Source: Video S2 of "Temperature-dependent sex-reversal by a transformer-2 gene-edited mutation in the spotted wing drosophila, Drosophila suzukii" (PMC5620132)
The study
The authors use CRISPR/Cas9 to put a point mutation into transformer-2, copied from a known temperature-sensitive allele of D. melanogaster, and test how rearing temperature affects body form, gonads, fertility and gene expression in XX and XY flies.

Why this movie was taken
It is the wild-type control for a companion movie of sperm from XY mutant males. It shows sperm from wild-type XY males at 3 days after adult eclosion. The related gonad figure uses flies reared at 26 °C; the movie legend does not repeat the temperature. There is one panel and no fluorescent marker is described; it looks like phase-contrast transmitted light, though the paper does not state the optics. It is a time-lapse of a 21 s period compressed into one second; 8 frames, so about 3 s apart if evenly spaced. No clock is printed. Printed scale bar 50 µm.

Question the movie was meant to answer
What is the state of the sperm from wild-type males, and does their position or shape change or stay the same over the recording?

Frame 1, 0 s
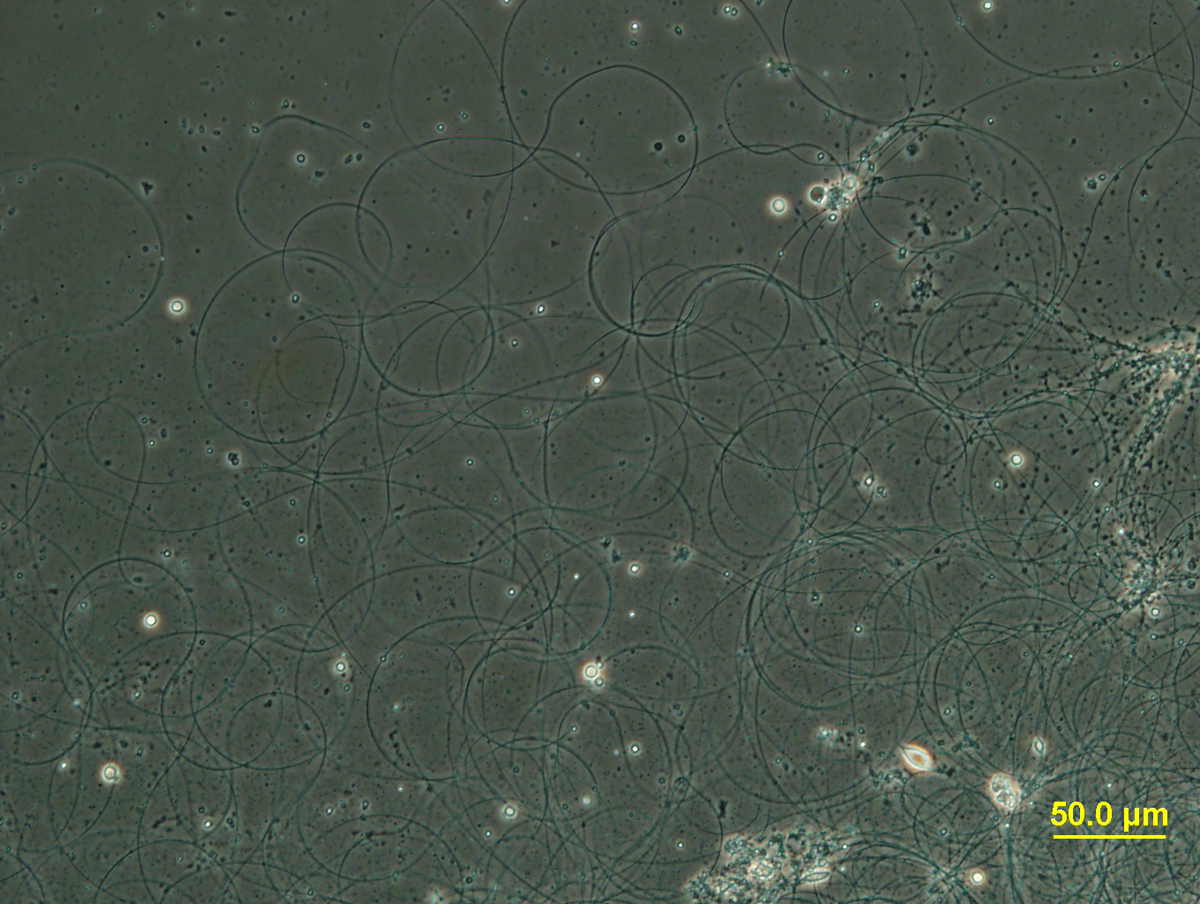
These are mature sperm from a wild-type XY male, spilled from the reproductive tract into fluid. Each fly sperm is mostly flagellum: a very thin cell with a needle-like head that is hard to tell from the tail without a nuclear label. In Drosophila, the tail holds an axoneme flanked by long mitochondrial derivatives. Dynein motors slide the axoneme's microtubules using ATP, sending bends along the tail. Sperm develop as interconnected cysts, are separated into individual cells by individualization, and are then stored in the seminal vesicle.

In D. melanogaster, transformer-2 directs female development in XX flies but is also needed in the XY germ line for functional sperm. This control therefore sets the standard for the mutant: do normal tails form, and do they move?

At this moment the sperm are plentiful, long and slender. Many tails lie as separate smooth arcs and loops, often about 50–80 µm across, which suggests that elongation and individualization succeeded. Others remain in dense swirls or fan out from clumps that are probably torn tissue or sperm masses. The round, refractile bodies are probably other cells or droplets. Smooth curvature fits flexible, intact flagella, but one still frame cannot show beating; later frames must test that.

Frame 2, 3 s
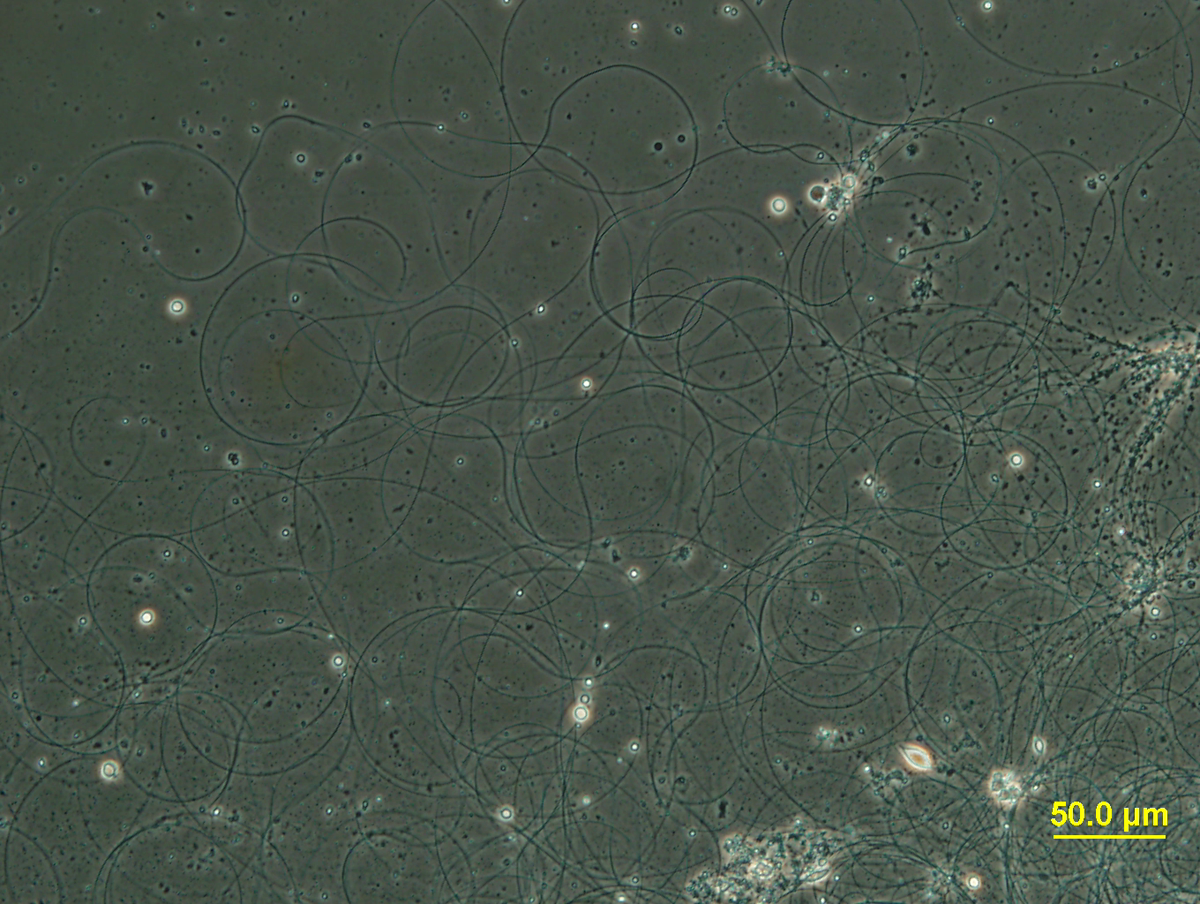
The wild-type sperm are motile: within 3 s many tails have taken new paths, and this answers the question the first frame left open. Near the left edge, where there had been a single wide arc, there is now an S-shaped tail, and loops in the central tangle have opened, shifted or been replaced. Bulk flow is a poor explanation, because the tissue clumps and most loose particles stay put while tails among them rearrange. A few round bodies move, one by nearly 20 µm, probably pushed by passing tails or locally stirred fluid.

The tails stay smoothly curved as they move, as expected if dynein-driven sliding sends bends along an intact axoneme. Motion is uneven: one broad arch near the top barely changes, so that stretch is either quiet or sliding along its own track. Frames 3 s apart are too sparse to follow single beats or tell which way bends travel.

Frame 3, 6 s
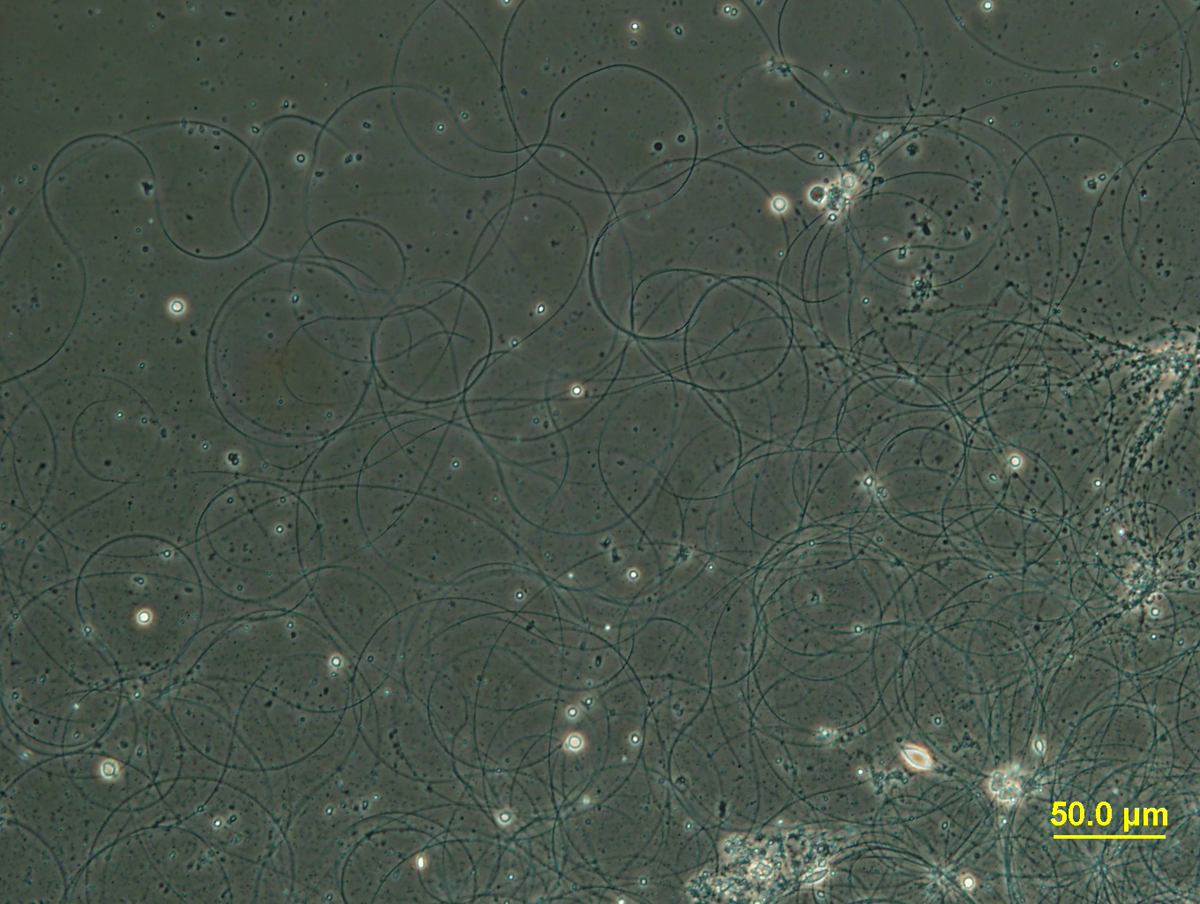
The sperm keep moving, so the motility seen in the first interval is sustained rather than a brief disturbance. The S-shaped tail near the left edge has deepened its bend: its shallow hump is now a rounded loop about 45–50 µm across, and the neighbouring curve has shifted by roughly 10 µm. Active bending along the flagellum explains this better than drift, since the spindle-shaped body and tissue clumps stay in place.

In the crowded coil farther right, individual tails change paths while the ring as a whole persists. Tails probably slide along one another there, keeping similar curvature. A nearby group of round bodies separates and shifts by about 10 µm, probably pushed by moving tails or local flow.

The broad upper arch still holds its shape, and the beaded strands fanning from the right-hand clump hardly change; attachment there may restrict movement.

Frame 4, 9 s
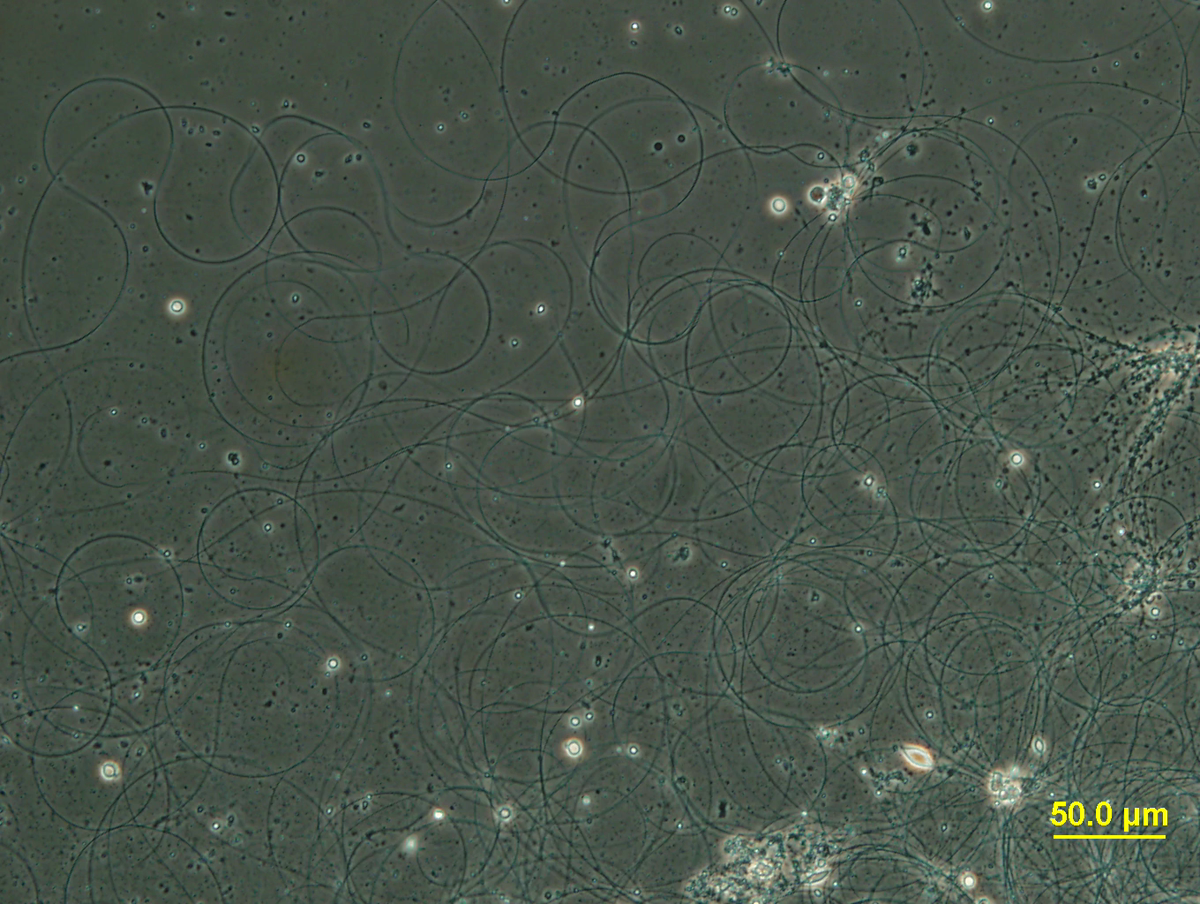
The sperm are still actively bending at 9 s, and tails are travelling as well as flexing. Near the left edge, the S-shaped tail's loop has risen by more than 20 µm, while the stretch beneath it has bowed out and a tail now crosses it, closing a figure-eight. Dynein-driven sliding that carries bends along a flexible axoneme would explain this. Bulk flow would not, since the nearby round body stays put.

In the central tangle, most loops have new paths around nearly stationary dark clumps. The crowded coil beside it keeps its circular form, but its strands have spread outward on the left by about 15 µm, consistent with long tails sliding past one another along similar curves.

The broad upper arch shifts by only about 3 µm at its crest and keeps much the same course at both ends, although other tails have now moved across it. Swimming neighbours therefore do not displace it much. It could be a quiet stretch or a tail sliding exactly along its own track; these frames cannot separate the two. The beaded strands near the right-hand clump remain comparatively still.

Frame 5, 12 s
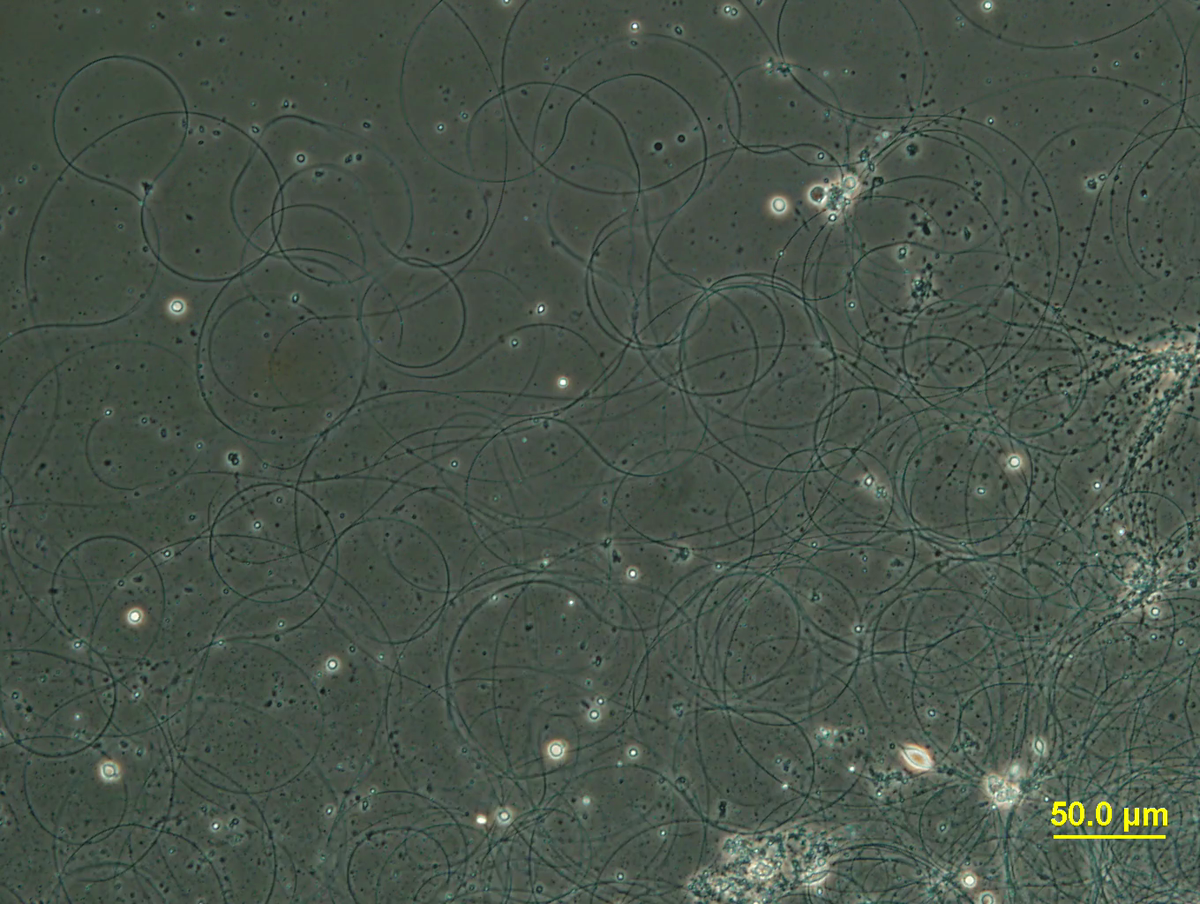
The sperm remain motile at 12 s, and their tails are now regrouping as well as bending. Left of the crowded coil, several tails that ran as separate loops follow one shared arc about 80 µm across, probably because long flagella swimming in close contact align and slide along one another. The coil itself loosens, its strands splitting into narrower, overlapping loops, so these groupings are temporary and the sperm are not stuck together there.

Near the left edge, the figure-eight tail carries its upper loop about 10 µm farther up while its lower loop widens, consistent with a bend continuing to shift along one flexible flagellum.

Just inside the new arc, a large round body moves about 8 µm one way, a nearby pair moves a similar distance the other way, and another neighbour stays put. Such opposed movements fit local pushing or stirring by tails better than bulk flow. The beaded strands by the right-hand clump still change little.

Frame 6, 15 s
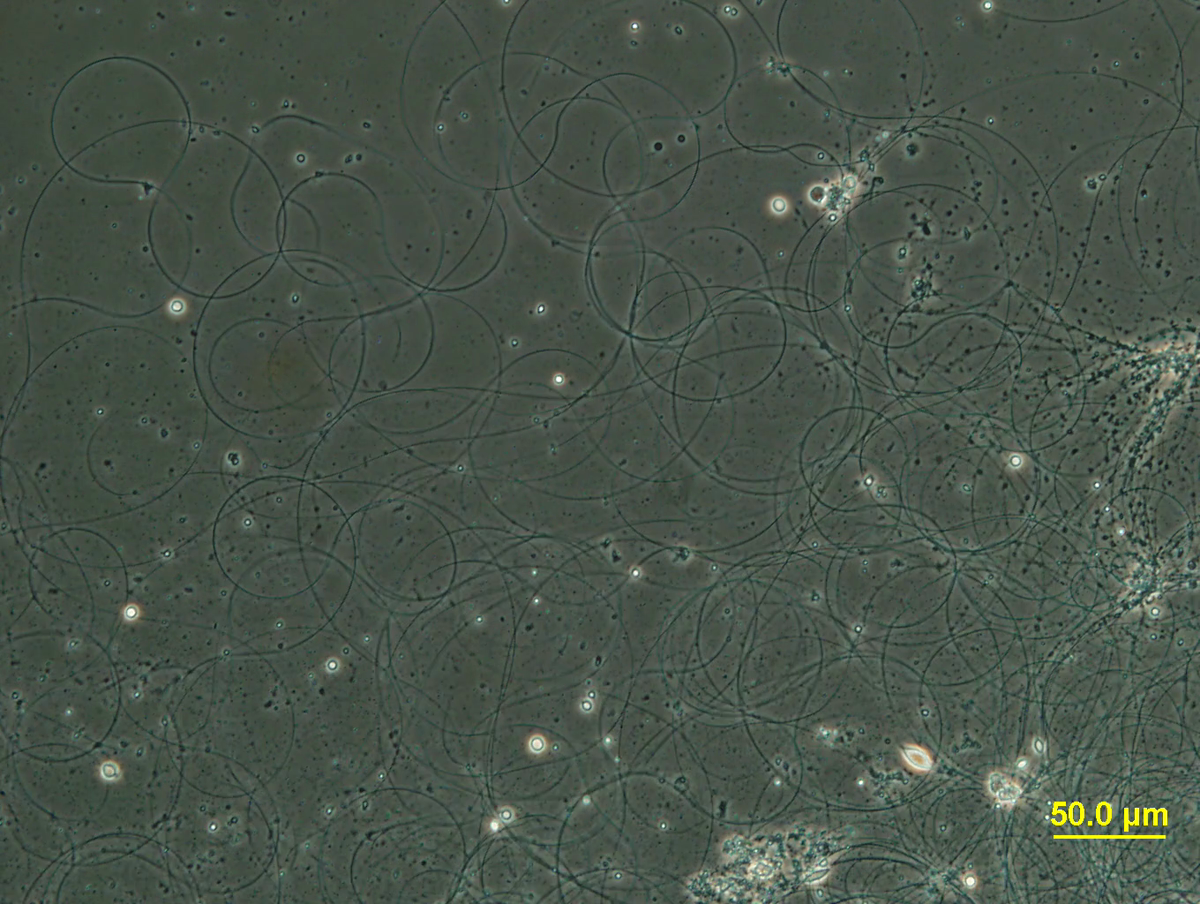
The sperm remain motile at 15 s, and the grouping that formed by 12 s has already come apart. The shared 80 µm arc left of the crowded coil is gone. In its place, tails run as longer, flatter curves, some crossing the old arc's interior. Alignment there was therefore brief, as expected if neighbouring flagella slide past one another without lasting attachment. The coil itself still keeps its ring of overlapping strands, probably because fresh stretches of tail keep feeding along similar curves.

Near the left edge, the figure-eight tail's upper loop stays within a few µm of its earlier place, while the lower loop deepens and the curve beneath it re-bends toward the nearby, stationary round body. Different stretches of tail are thus changing at different rates.

In and around the former arc, several round bodies now move broadly the same way, by about 5–16 µm, including one that had stayed put over the previous interval. Others nearby stay fixed, and one just beyond the group moves about 6 µm oppositely. Departing tails may have stirred or freed them, but a shared direction also fits slow fluid flow past bodies stuck to the glass. The beaded strands still barely change.

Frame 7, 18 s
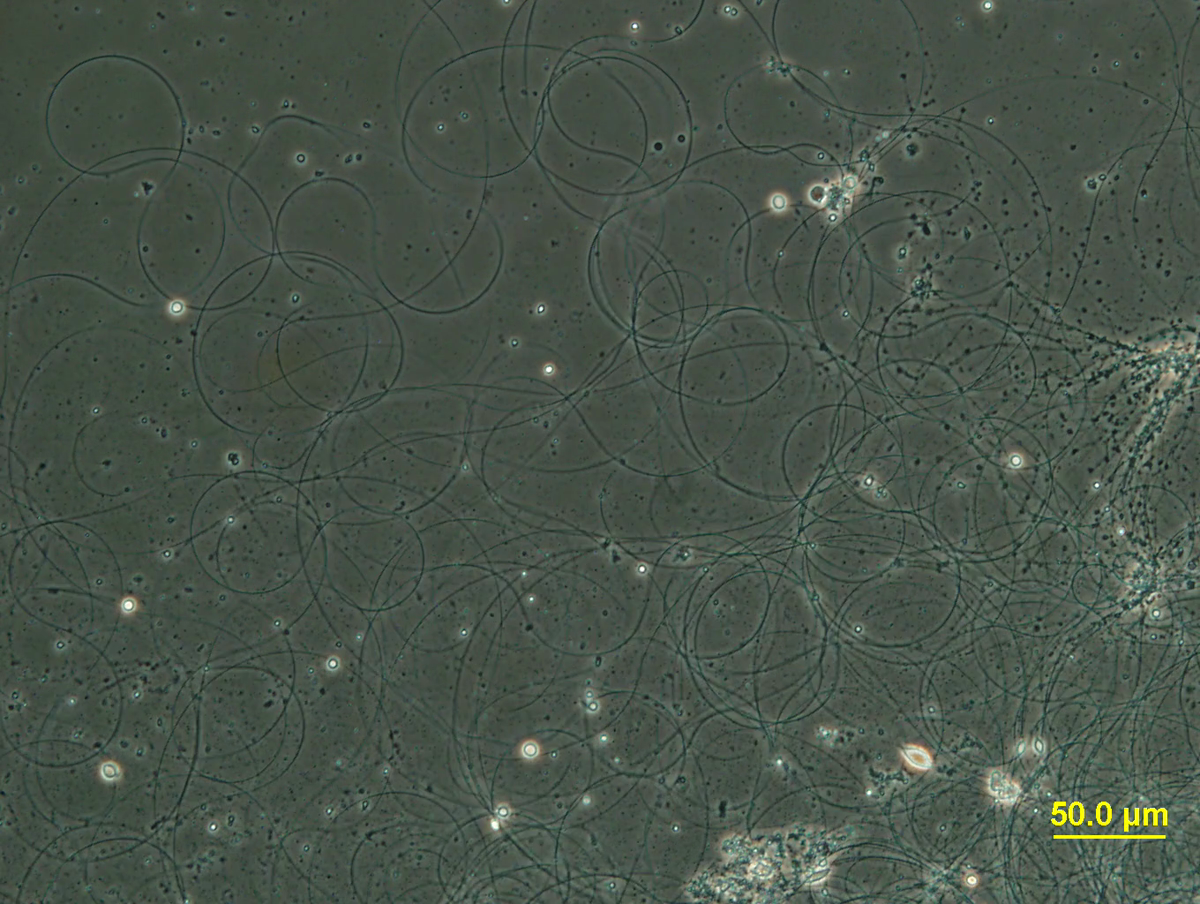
The sperm are still motile at 18 s, and tails that ran separately are bundling again, now in the dense tangle left of the right-hand clump. At 15 s many crossed there or met at a narrow junction. Several now run side by side in one sinuous strand, bordering an oval gap about 55 µm wide to its right. This second regrouping supports the idea that long flagella align briefly as they slide past one another, through close contact or fluid coupling, rather than sticking.

Nearby, two small bodies move roughly 6–9 µm in opposite directions and a third moves about 7 µm toward a stationary partner, while the spindle-shaped body stays put. That fits local stirring.

Near the left edge, the figure-eight tail's upper loop barely shifts, but the stretch above the fixed round body arches about 10 µm higher, so bending remains uneven along tails. The beaded strands change little.

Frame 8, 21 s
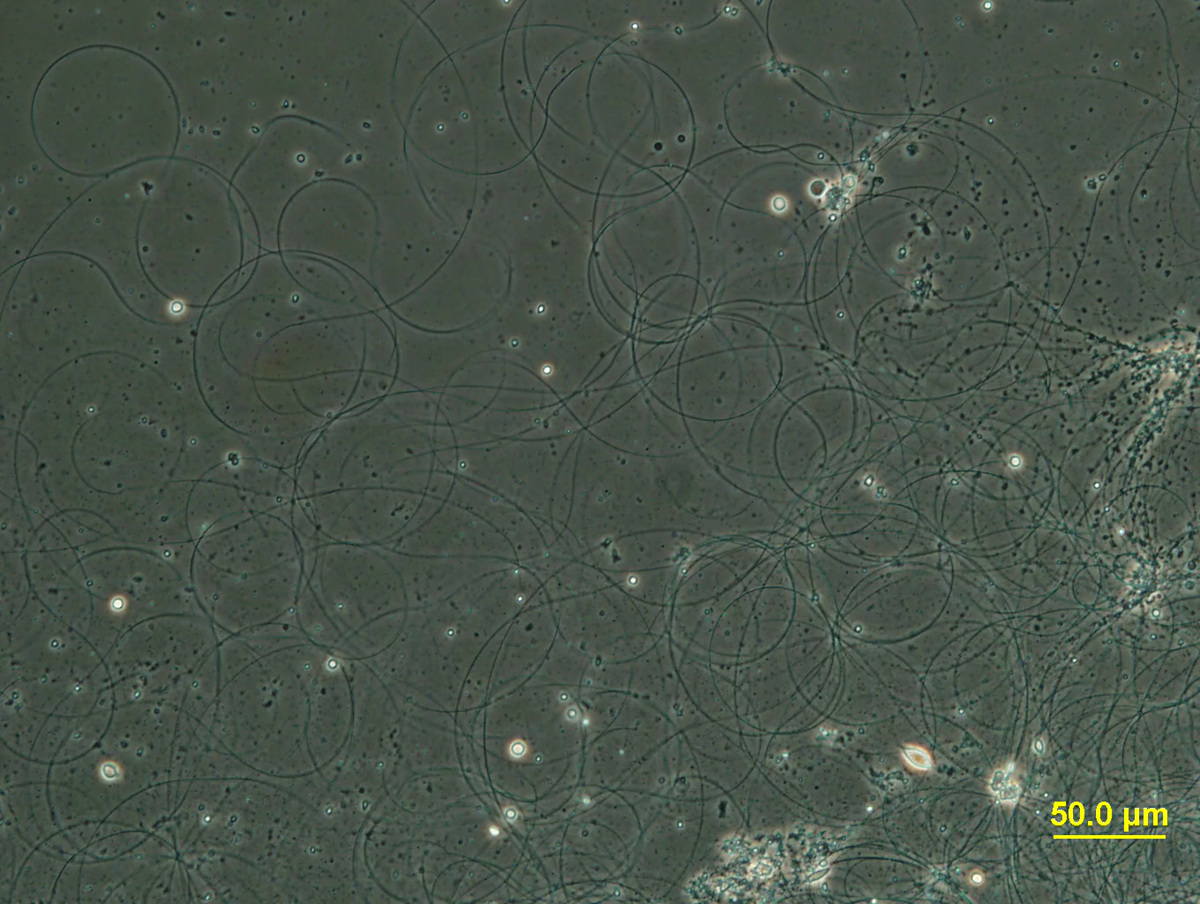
The wild-type sperm are still swimming in the last frame, and the side-by-side bundle seen at 18 s is already fraying. Its upper part opens into a loose fan, while tails now converge lower down, beside the coil. This third short-lived grouping again favours brief alignment over sticking. The coil keeps its ring, but more strands now share its left edge, which bulges outward by roughly 6 µm. The ring as a whole has also moved since the start: two stationary bodies that lay inside it at 0 s now sit on or beyond its opposite rim. Its strands have therefore shifted together past fixed objects, by tail sliding, slow flow or both.

Near the left edge, the figure-eight tail's upper loop widens by about 5 µm, and the stretch above the stationary round body arches another 10 µm higher. Several bodies among the tails move about 5–12 µm while others stay put, fitting local stirring, slow flow past stuck bodies, or both.

Over 21 s, then, these sperm kept changing both position and shape, probably through dynein-driven bending of intact axonemes. That is the standard for judging the mutant sperm. It demonstrates motility, not fertility, and the 3 s sampling gives no beat frequency.

